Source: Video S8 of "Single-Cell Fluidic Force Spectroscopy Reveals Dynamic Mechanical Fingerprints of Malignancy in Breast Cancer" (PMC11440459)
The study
The authors compare the mechanics and docetaxel (DTX) response of three sublines of the human breast cancer line MDA-MB-231: parental (WT), connexin 43 knocked down (shCx43) and connexin 43 overexpressed (Cx43D). Connexin 43 is a gap junction protein. In earlier work by the group, the sublines differed in metastatic potential, with shCx43 the most aggressive. DTX stabilises microtubules.

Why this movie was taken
It is one of three live films, one per subline, made to accompany sensor recordings and fixed-cell actin staining during DTX treatment. It shows shCx43 cells on a glass-bottom dish in bright field (grey) overlaid with GFP fluorescence (green). GFP comes from the knockdown plasmid and marks transfected cells; it does not report actin or connexin. According to the methods, imaging was every 20 min for five rounds before treatment, then every 2 min for 60 min in 20 nM DTX. A bar along the bottom has a sliding marker for progress and a label at the start of treatment. No clock or scale bar is visible in the two frames seen.

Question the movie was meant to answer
Do the shape and attachment of shCx43 cells change after DTX is added, and if so how, when, and in which cells?

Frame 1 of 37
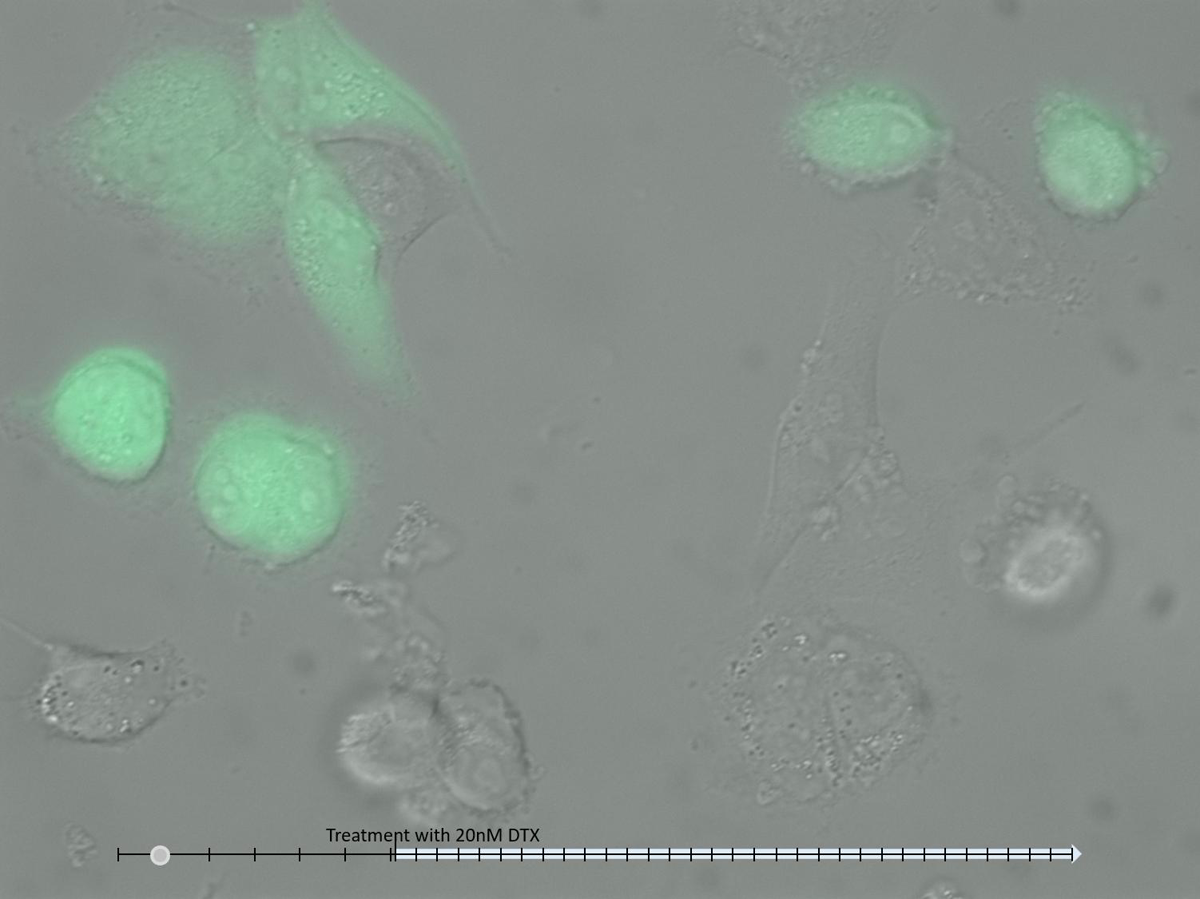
These MDA-MB-231 shCx43 cells are still untreated, and they already differ widely in how they hold the dish. An adherent cell's shape reflects a balance: actomyosin pulls inward against integrin adhesions, while microtubules support extensions, regulate adhesion turnover and hold the RhoA activator GEF-H1 inactive. Docetaxel binds β-tubulin and stops microtubules from turning over, so the experiment asks whether that upsets the balance within an hour. Its classic effect, mitotic arrest, generally takes longer to build up. Low connexin 43 may matter more through adhesion than coupling: in earlier work the parental line already showed no measurable dye coupling, and the knockdown raised N-cadherin and lowered E-cadherin (PMC6521103). None of this is visible here.

The GFP-marked group is well attached: a broad, thin area, which a faint seam suggests is two cells, lies against two elongated cells, one drawn into a long tail, with an unmarked cell tucked between them. Below them, two marked cells are compact, one still holding a pointed extension, and two more across the field are only partly spread. Their stronger GFP probably reflects greater thickness as well as expression. The larger compact cell holds nucleolus-like discs on both sides, so it is probably binucleate or two cells in interphase.

Unmarked cells, which may carry little or no knockdown plasmid, range from very flat to a rounded cell with a knobbly, bleb-like margin, perhaps stressed or poorly attached. Because rounding precedes the drug, each cell must serve as its own baseline.

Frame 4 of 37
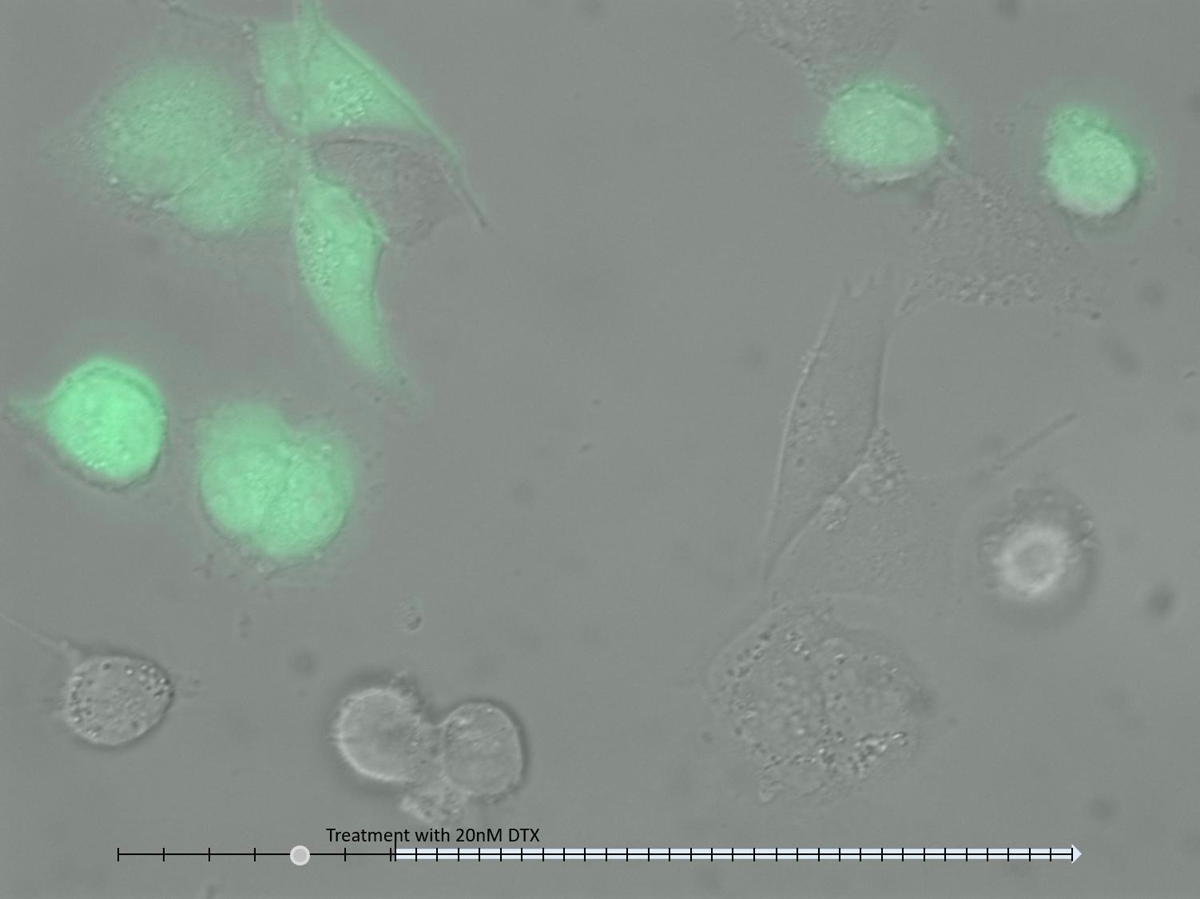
Several cells are pulling inward before any docetaxel is present, so contraction and rounding are already part of this dish's baseline. The unmarked cell at the lower left goes from angular to round over roughly an hour but keeps a thin tether, which suggests its body retracted faster than its adhesions released. The unmarked pair also rounds up, leaving a narrow contact. The marked group loses about a tenth of its area: the broad pair draws in its outer margin, the long tail shortens slightly, and the unmarked cell tucked among them pulls back its pointed lower edge. The central unmarked spindle cell now ends in fine projections, probably retraction fibres.

Actomyosin tension outrunning adhesion would explain this, through normal motility or through stress from light or stage conditions; the movie cannot separate these. Not every cell joins in: the large flat cells stay spread, and the rounded blebbing cell grows smoother rather than breaking up, which weakens the idea that it is dying.

The larger rounded marked cell gradually becomes cleft into lobes. Its nucleolus-like discs stay visible on both sides as the cleft forms, and nucleoli normally disperse in mitosis, so a binucleate cell or two closely apposed cells fits better than division.

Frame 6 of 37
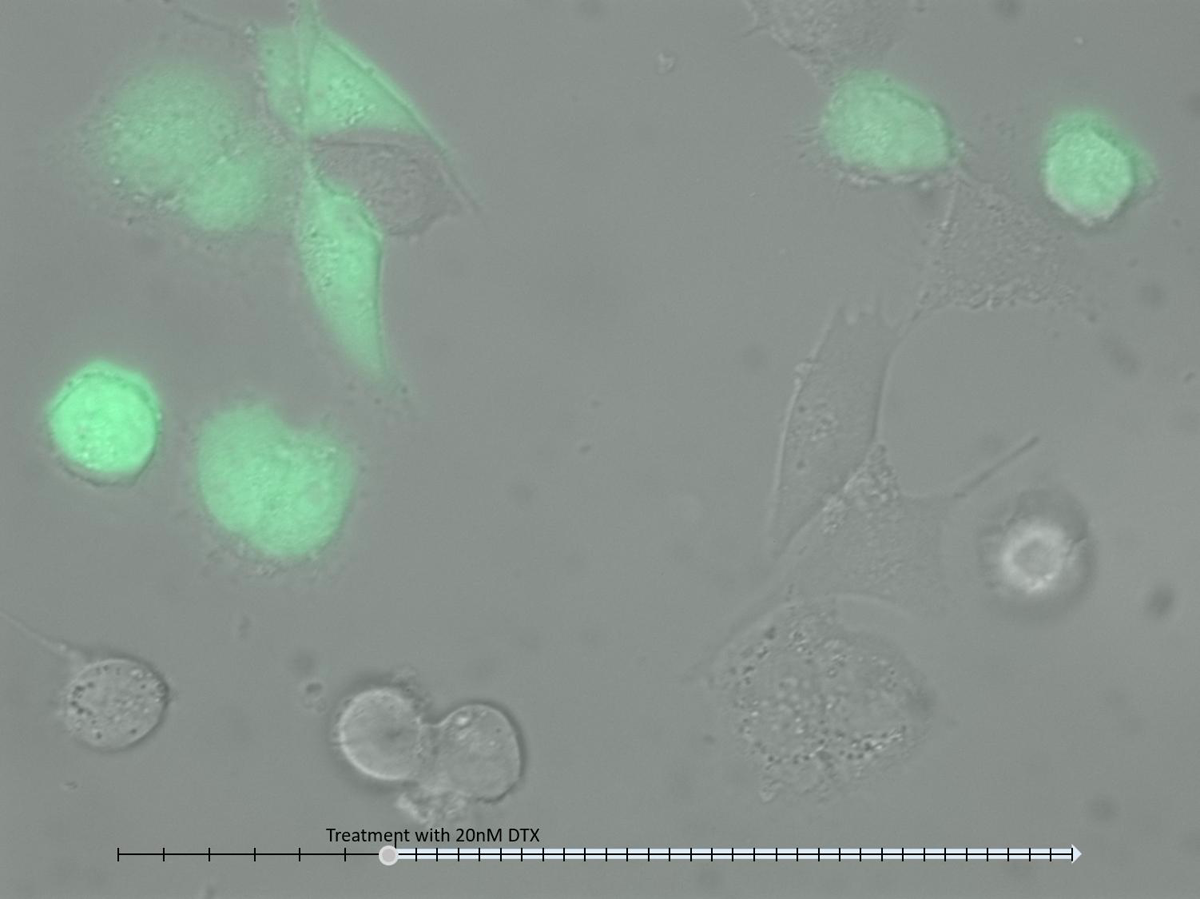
Contraction carries on up to the start of docetaxel, but unevenly and, in the marked group, more slowly. The strongly GFP-marked cell on the left withdraws its last pointed extension in two steps, first to a stub and then to a smooth, round outline, losing nearly a tenth of its area. Because this began before the marker reached the treatment label, stabilised microtubules cannot have started it. The marked group, by contrast, gives up only about 1 to 3% over these 40 min, so its earlier retraction is fading before the drug arrives.

Unmarked cells contract too. The spindle cell's toothed end pulls back toward its body while one upper corner stays joined to the angular cell above, and the thin flat cell below shortens its long process as its edge draws in around it. Actomyosin is probably pulling these edges off weakening adhesions, since the tips move inward rather than just thinning. The most granular flat pair stays spread, the tethered cell and rounded pair hold their shapes, and the formerly blebbing cell is now smooth.

The lobed marked cell keeps its notch; its inner seam is no longer resolved, which a softer focus could explain. Within the broad marked pair, a compact rounded body now stands out beside the flatter part, supporting the reading as two cells.

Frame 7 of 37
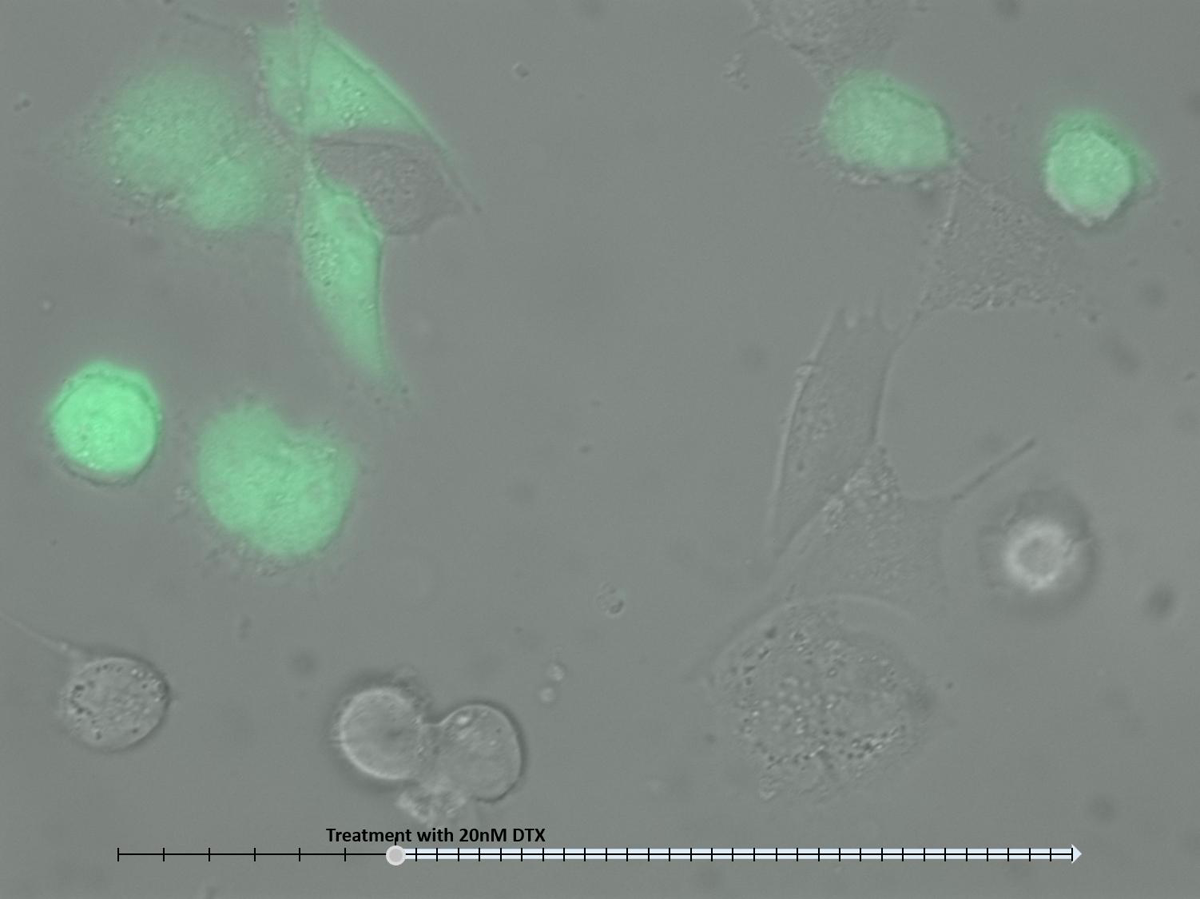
The cells hold their shapes as docetaxel is introduced, so adding it produces no instant contraction or detachment. This is a statement about the moment of treatment rather than about the drug's delay: the progress marker barely advances between the last pre-drug view and the labelled start, so the time for any response is short and unstated. Other work suggests taxanes at low doses accumulate gradually in cells (PMC13751295), so a lack of response here is expected whatever docetaxel does later.

The round marked cell, the tethered cell and the touching pair all keep their places even though new particles drift into view, probably stirred up when drug was added. These rounded cells therefore still seem to be held to the dish, and rounding here is not yet detachment. The spindle cell's toothed end, its bridge to the angular cell above and its neighbour's long process also stay put, so tension between these cells is still balanced at this point.

The broad marked cells' thin margin looks slightly wider, and the lobed cell's notch softer, but a small focus shift could explain both.

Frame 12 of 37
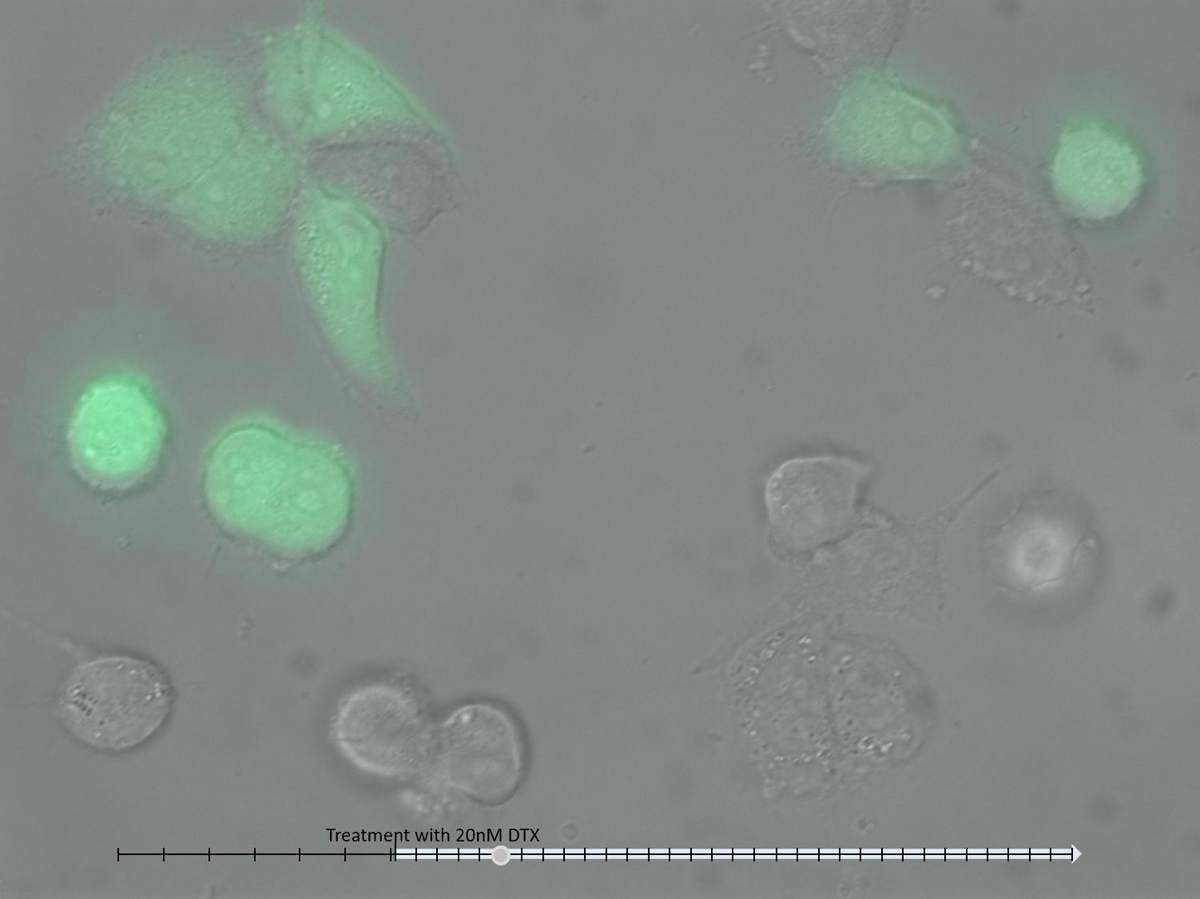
An attached cell loses its grip almost as soon as docetaxel is in, and the bridge joining it to its neighbour snaps. By the first 2 min step the spindle cell's toothed end has pulled back; its body is compact by about 6 min and then rounds slowly. As it shortens, its contact with the angular cell above is stretched into a thin, straight thread, which breaks between about 4 and 6 min. The angular cell then loses its long reach and narrows, leaving fine fibres. The two were therefore under shared tension. The fast-then-slow course suggests adhesions gave way and stored actomyosin tension recoiled.

Docetaxel could have tipped this balance: in other cancer cells taxanes release GEF-H1 from microtubules and activate RhoA, and high-dose paclitaxel makes MDA-MB-231 cells round quickly (PMC13751295). Those doses were well above 20 nM, however, and docetaxel's effect on RhoA built up over time. A collapse within 2 min, in a cell already retracting, could equally come from adding medium.

The response is not yet general, as the upper marked group shrinks only about 2%. The lobed marked cell tightens and its notch shallows, with nucleolus-like discs in each half, favouring a binucleate cell or two apposed cells. The left round marked cell becomes slightly more compact, while the tethered cell and rounded pair barely change.

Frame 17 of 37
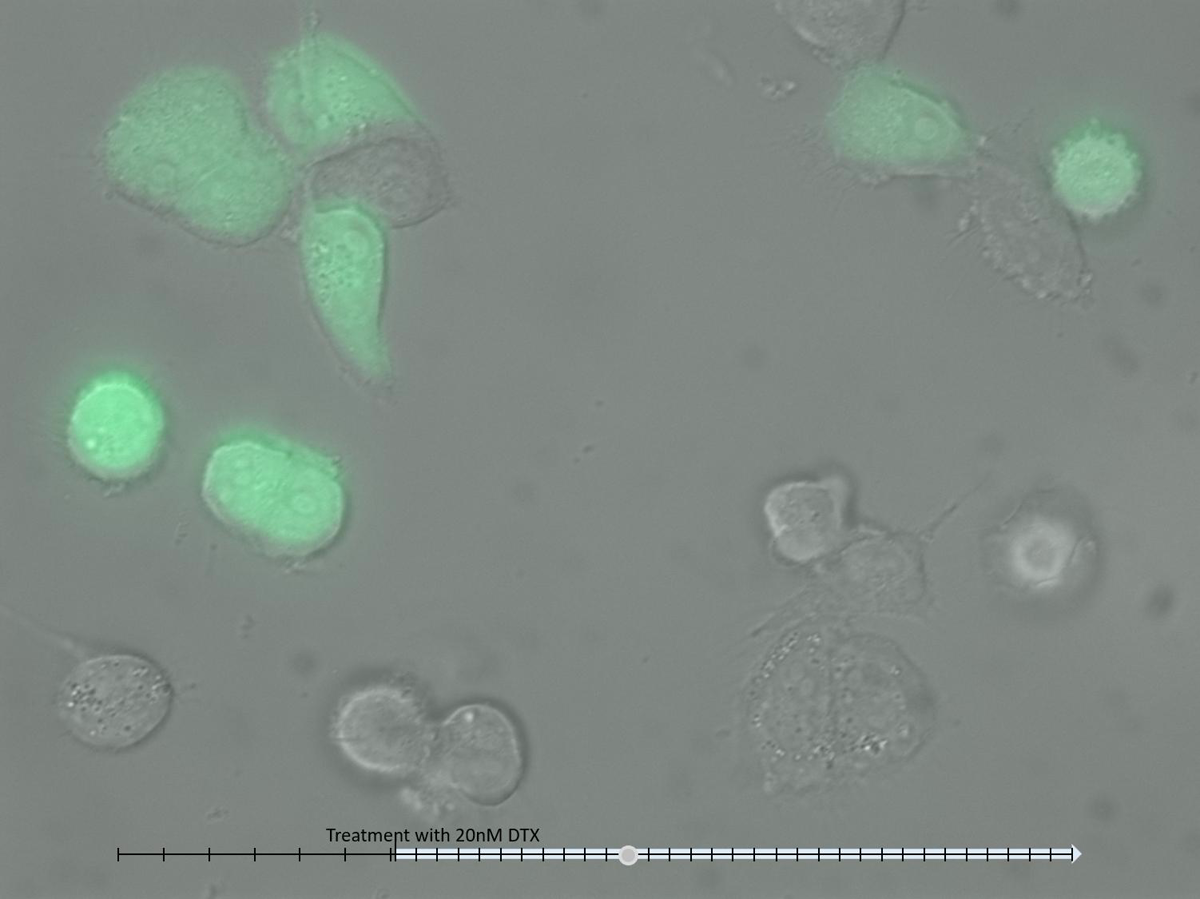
By about 20 min of docetaxel, retraction has spread to cells that had stayed flat. The broad marked pair draws in its thin outer skirt until its edge is smooth and defined, and the tailed cell beside it shortens; the marked group as a whole loses roughly a tenth of its area in about 12 min, far faster than just before treatment. The thin unmarked cell draws in to a small body with a visible nucleus, leaving fine strands on the dish. The granular flat pair retreats more slowly on one side, also leaving strands. These are probably retraction fibres, so some adhesions persist while actomyosin pulls the body inward.

Contraction in both marked and unmarked cells fits a dish-wide influence. Docetaxel could contribute by impairing microtubule-dependent edge support or by freeing GEF-H1 to activate RhoA. However, medium addition came at the same time, and light exposure also rose because imaging became ten times more frequent, so the faster pace cannot be credited to the drug alone.

The lobed cell's remaining notch flattens over a few minutes, still with nucleolus-like discs in each half. The rounded marked cell across the field becomes knobbly, perhaps through blebbing under cortical tension or stress. The tethered cell and round pair barely change, and no cell visibly detaches.

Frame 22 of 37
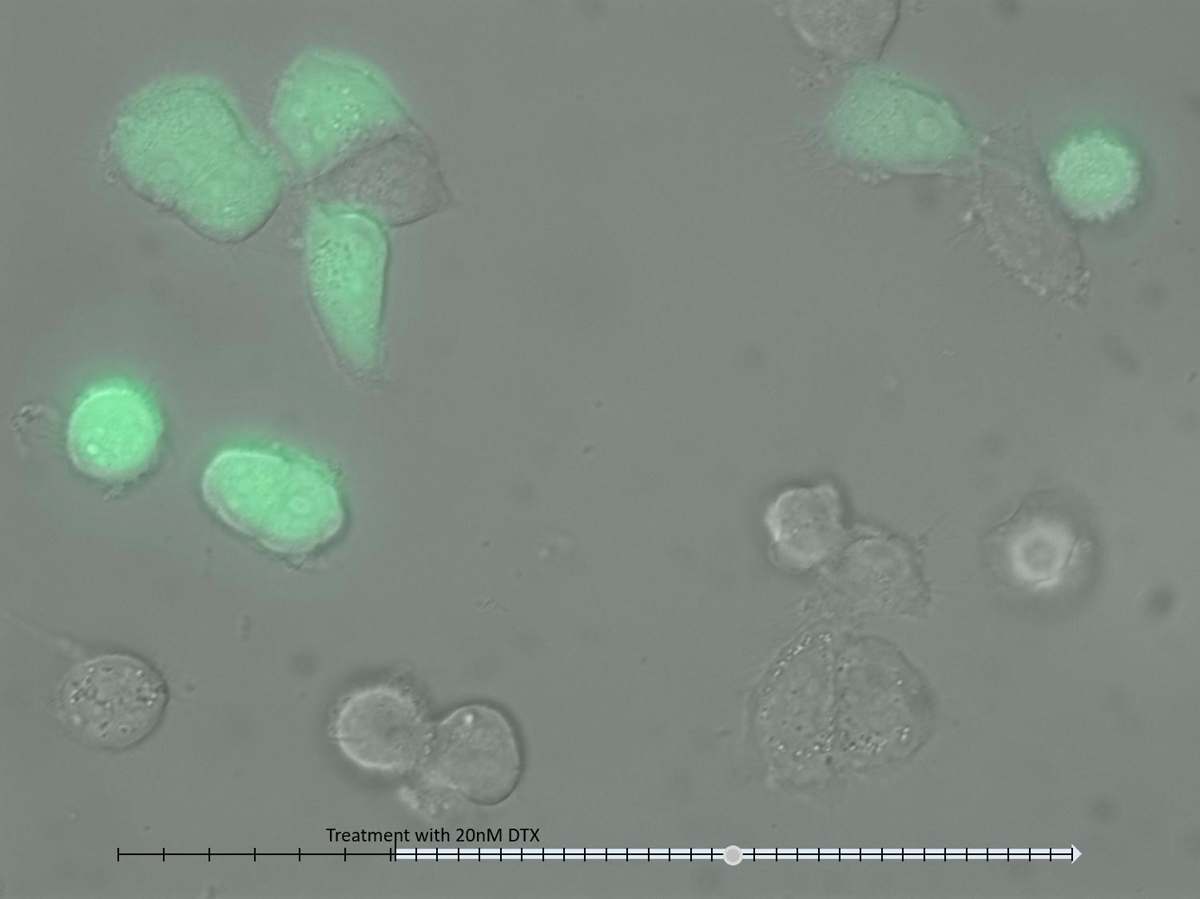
Between about 20 and 30 min of docetaxel, contraction continues at nearly the same pace in the marked group, which loses a further 8 to 9% of its area, with cells now mostly losing their remaining outlying attachments. The upper marked cell loses its thin upward process and rounds its top edge. The broad marked pair draws in and a gap opens beside that neighbour, while the tailed cell's tip creeps toward its body. The unmarked cell tucked among them becomes more angular, with a pointed outer corner. It is probably being stretched between its remaining adhesions and neighbours that are pulling inward.

The thin unmarked cell's long strand shortens to a stub, and the granular pair loses most of its strands and ragged skirt, as expected if retraction fibres release or are reabsorbed. The compact former spindle cell shrinks further and becomes lumpier.

The lobed cell narrows to a smooth oval, still with nucleolus-like discs in each half, and the knobbly marked cell's projections become finer, so its surface is remodelling rather than steadily blebbing. The tether and round pair persist. Adhesion is being reduced, not abolished; docetaxel's share remains unresolved.

